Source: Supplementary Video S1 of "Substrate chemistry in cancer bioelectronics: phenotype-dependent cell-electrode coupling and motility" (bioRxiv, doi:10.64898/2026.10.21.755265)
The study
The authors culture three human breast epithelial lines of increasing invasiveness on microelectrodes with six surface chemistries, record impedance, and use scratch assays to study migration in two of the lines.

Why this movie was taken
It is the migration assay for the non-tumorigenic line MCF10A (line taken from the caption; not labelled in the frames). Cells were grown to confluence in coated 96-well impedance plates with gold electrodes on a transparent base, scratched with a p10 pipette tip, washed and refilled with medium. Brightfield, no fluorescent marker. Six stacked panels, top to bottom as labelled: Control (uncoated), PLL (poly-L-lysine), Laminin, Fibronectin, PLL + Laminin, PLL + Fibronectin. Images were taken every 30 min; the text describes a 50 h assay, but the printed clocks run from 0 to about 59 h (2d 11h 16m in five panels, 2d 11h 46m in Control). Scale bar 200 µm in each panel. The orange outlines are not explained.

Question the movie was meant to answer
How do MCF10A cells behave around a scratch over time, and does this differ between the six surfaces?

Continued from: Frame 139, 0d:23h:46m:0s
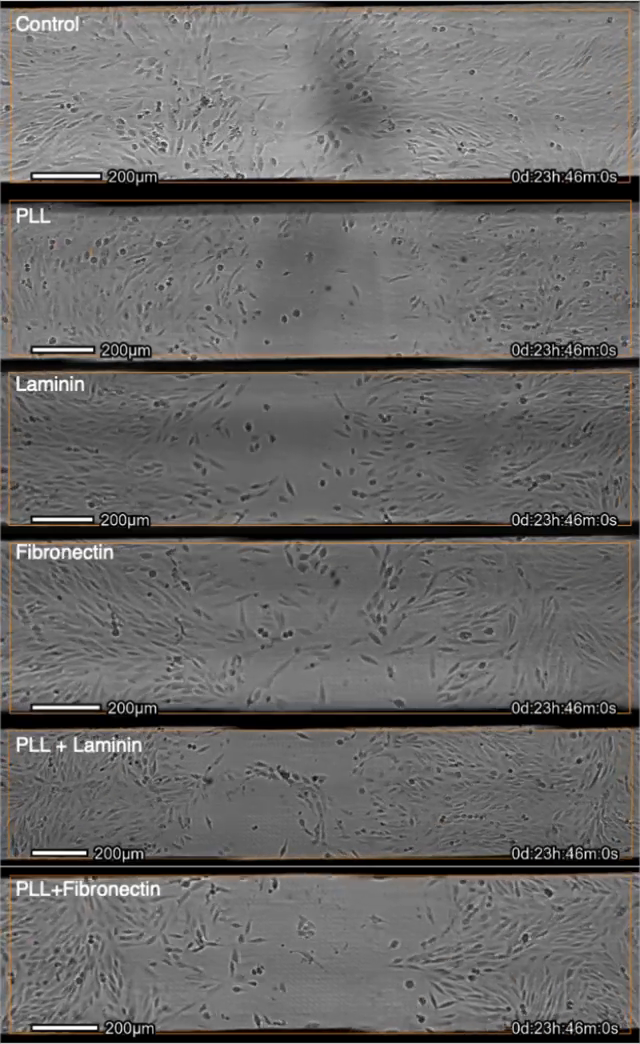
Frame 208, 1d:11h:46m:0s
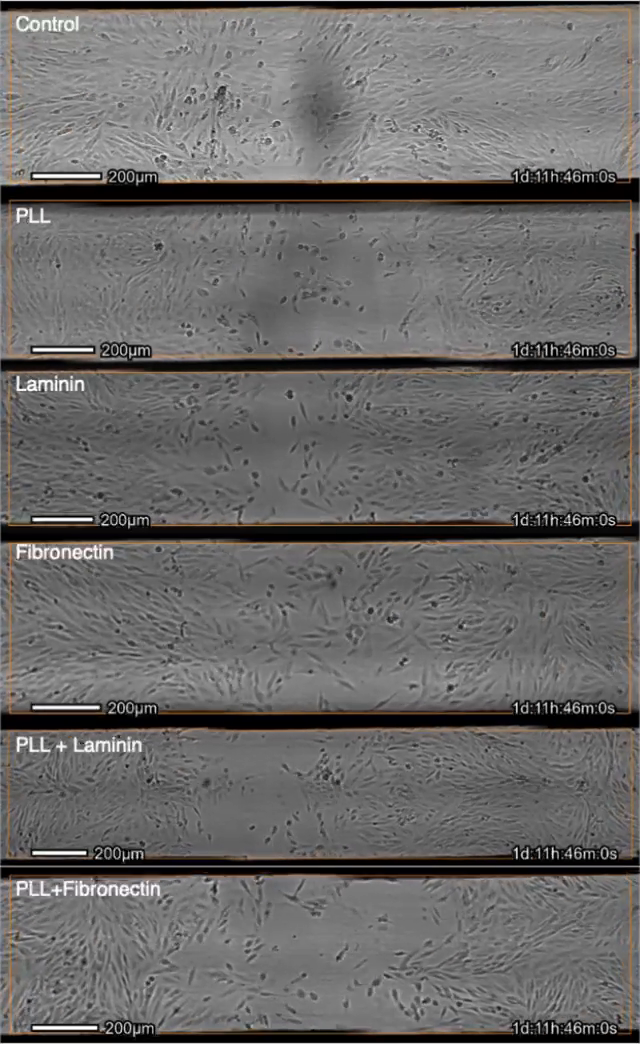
The MCF10A cells keep filling the wounds, but the multicellular strands prove unstable and scattered single cells now do most of the crossing. On PLL + laminin, the arc breaks from the near side within about 2 h and contracts into a compact cluster in mid-gap, held to the near side only by a fine thread and to the far sheet by a band of cells. Over the next 10 h the cluster is drawn back some 160 µm to the far sheet, leaving roughly 300 µm still sparse toward the near sheet. Actomyosin contraction through cell-cell contacts, winning over weak adhesion, could explain this recoil. Long cells at the near edge meanwhile lie parallel to the wound, an orientation that would not favour advance.

Rounded and paired cells become conspicuous in Control, laminin and fibronectin at about 28-31 h and are rarer again by the end of this interval on fibronectin and in Control, probably a wave of division that adds cells to the sheets and the gap. PLL also has fewer rounded cells than at 24 h, consistent with completed divisions.

On fibronectin, a cluster gathers mid-gap, briefly rings a small space, then disperses, so cells now populate most of the wound. Laminin and PLL gaps also hold many separate cells. PLL + fibronectin gains scattered cells but keeps wide open areas. In Control, a dark cluster tightens locally while surrounding cells stay spread.

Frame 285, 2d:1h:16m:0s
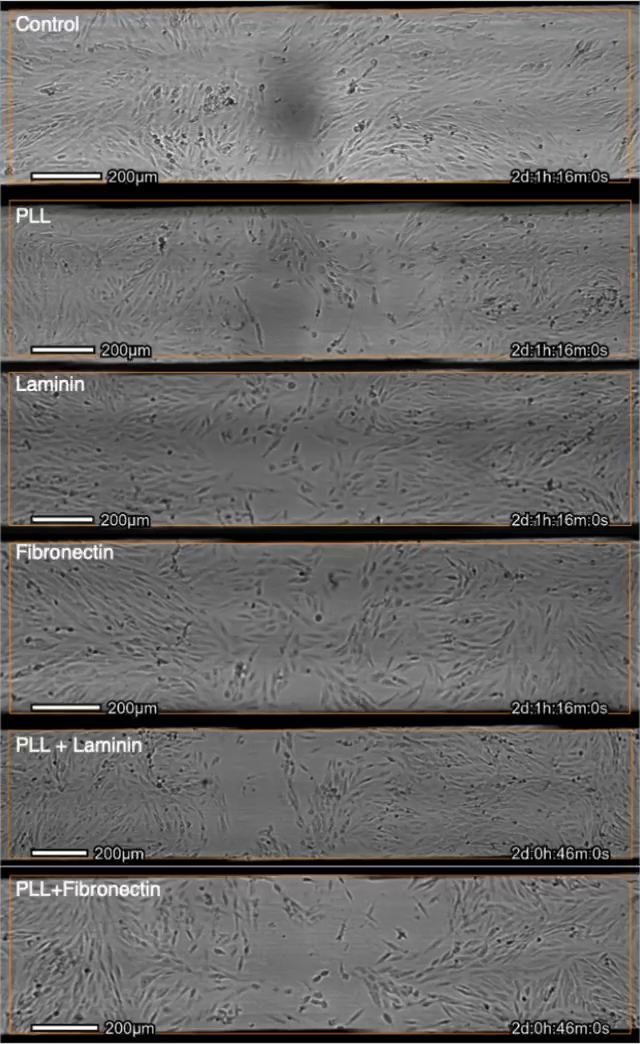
The MCF10A cells have mostly filled the wound with a loose, elongated population by about 49 h, while PLL + laminin and PLL + fibronectin remain the least closed. Control stays populated across its ill-defined wound, though compact clusters persist. On fibronectin, gap cells align into streams, probably as crowded spindle-shaped neighbours guide one another. On laminin, tapered cells link the margins loosely in the upper wound, and on PLL scattered gap cells gather into an elongated band that leaves open patches.

On PLL + laminin, separate cells near the lower gap first clump, then stretch out as strands grow from the compact cluster, which partly loosens. The collapse I described was therefore reversible. The new strand runs along the wound rather than across it, as do many near-edge cells, and roughly 200 µm stays sparse between them. Tension along this line could hinder closure. PLL + fibronectin advances patchily, leaving about 300 µm thinly occupied. Unequal starting wounds and single wells still prevent ranking the coatings.

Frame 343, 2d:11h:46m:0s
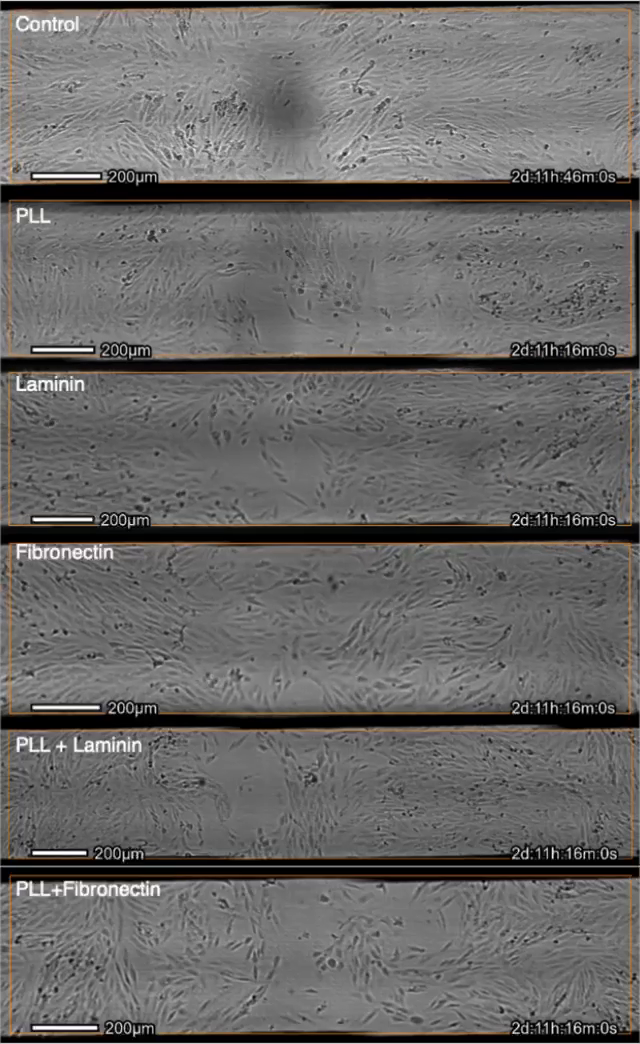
The MCF10A cells end the assay, at about 59 h, by aligning with their neighbours more than by sealing the wounds. On PLL + laminin, the strand running along the wound breaks into clumps, stretches out again by about 56 h, then takes in the lower clump to form a broad band of parallel cells. Cells at the near edge string into a thin arc facing it, yet roughly 200 µm between them stays almost bare, as it was 10 h earlier. This fits my guess that tension and alignment along the edge oppose closure, though weak adhesion or limited proliferation remain possible.

On fibronectin, a mid-gap cluster compacts, then loosens into a stream of elongated cells, probably through contact guidance. PLL + fibronectin narrows to perhaps 150-200 µm by scattered single cells. Laminin and PLL keep open patches in the lower wound; Control changes little.

All the wells contain motile cells, but unequal starting wounds and single wells still rule out ranking the surfaces.

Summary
The wounded sheets close a gap by converting motility they already have into outward migration, which depends on grip on the surface and on contacts with neighbours. In the coated wells the gap began roughly 0.9-1.0 mm wide, with a surviving strip of cells inside it on fibronectin. Through 1 h 46 min, cells rearranged within the sheets while the edges barely advanced. In Control, remnants folded by the scratch opened into separate cells by about 4 h and helped fill the wound within about 15 h. From about 4-6 h the margins crept forward, and by 8 h 46 min long single cells bridged sheet and strip on fibronectin. By 15 h several edges were loosening into individually motile cells, and on PLL + laminin a small leader group had left the near sheet at about 65 µm/h. At 24 h, PLL + laminin formed multicellular strands that met in an arc. Within 2 h the arc contracted into a cluster, which was drawn back to the far sheet by 36 h and later extended again along the wound. Division contributed: on PLL, rounding cells split into pairs that flattened within about an hour (20-24 h), and rounded pairs were common in other wells at about 28-31 h. By 59 h, fibronectin was largely filled with aligned streams, and laminin and PLL were loosely bridged with open patches. PLL + fibronectin remained thinly occupied, and PLL + laminin kept a nearly bare band of about 200 µm.

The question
Partly. The movie clearly shows that these cells enter the wound on all five coatings, first by slow edge advance (about 4-12 h), then largely as loose, elongated single cells (15-59 h). Behaviour does differ between wells: single-cell bridging on fibronectin (8 h 46 min), strands and recoil on PLL + laminin (23 h 46 min to 35 h 46 min), and incomplete filling of both combination wells (59 h). It cannot attribute these differences to surface chemistry. There is one well per surface, fibronectin had a head start, and Control's gap was partly occupied by remnants at 0 h. Nor is it certain that the cells are MCF10A, as explained below. Replicate wells with matched, debris-free gaps and confirmed cell identity are needed.

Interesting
First, the two supplementary movies may carry each other's labels. Here the cells are spindle-shaped, swirl in streams from 0 h and cross mostly one by one. In the companion movie, captioned MDA-MB-231, the cells form a fine-grained sheet without streams that folds at the scratch and, on laminin, closes as a continuous front by about 15 h. Published MCF10A wounds close with a smooth advancing edge (PMC12884785), whereas MDA-MB-231 cells look fibroblastic (PMC2656544). I am confident of the contrast, less so of the cause: a swap of files or captions, a line mix-up, or MCF10A that have become mesenchymal. The original file records, line authentication, and E-cadherin and vimentin staining would settle it. A swap would reverse which line each comparison of surfaces describes.

Second, strands on PLL + laminin join, recoil and re-extend, and finally lie along the wound facing a persistent bare band. Contractile tension may be outcompeting adhesion and steering cells parallel to the edge. I am fairly sure of the sequence, unsure of the mechanism, and it is one well. Low-dose blebbistatin, traction force microscopy and replicate wells would test it.

Third, dark, compact bodies are conspicuous within several sheets by 59 h, most of all in swirls of the far PLL sheet. They might be extruded or dying cells, contractile clumps or debris. Their presence is fairly clear, their identity is not; live caspase and membrane-integrity dyes with a nuclear label would distinguish them, and they could also affect impedance readings.

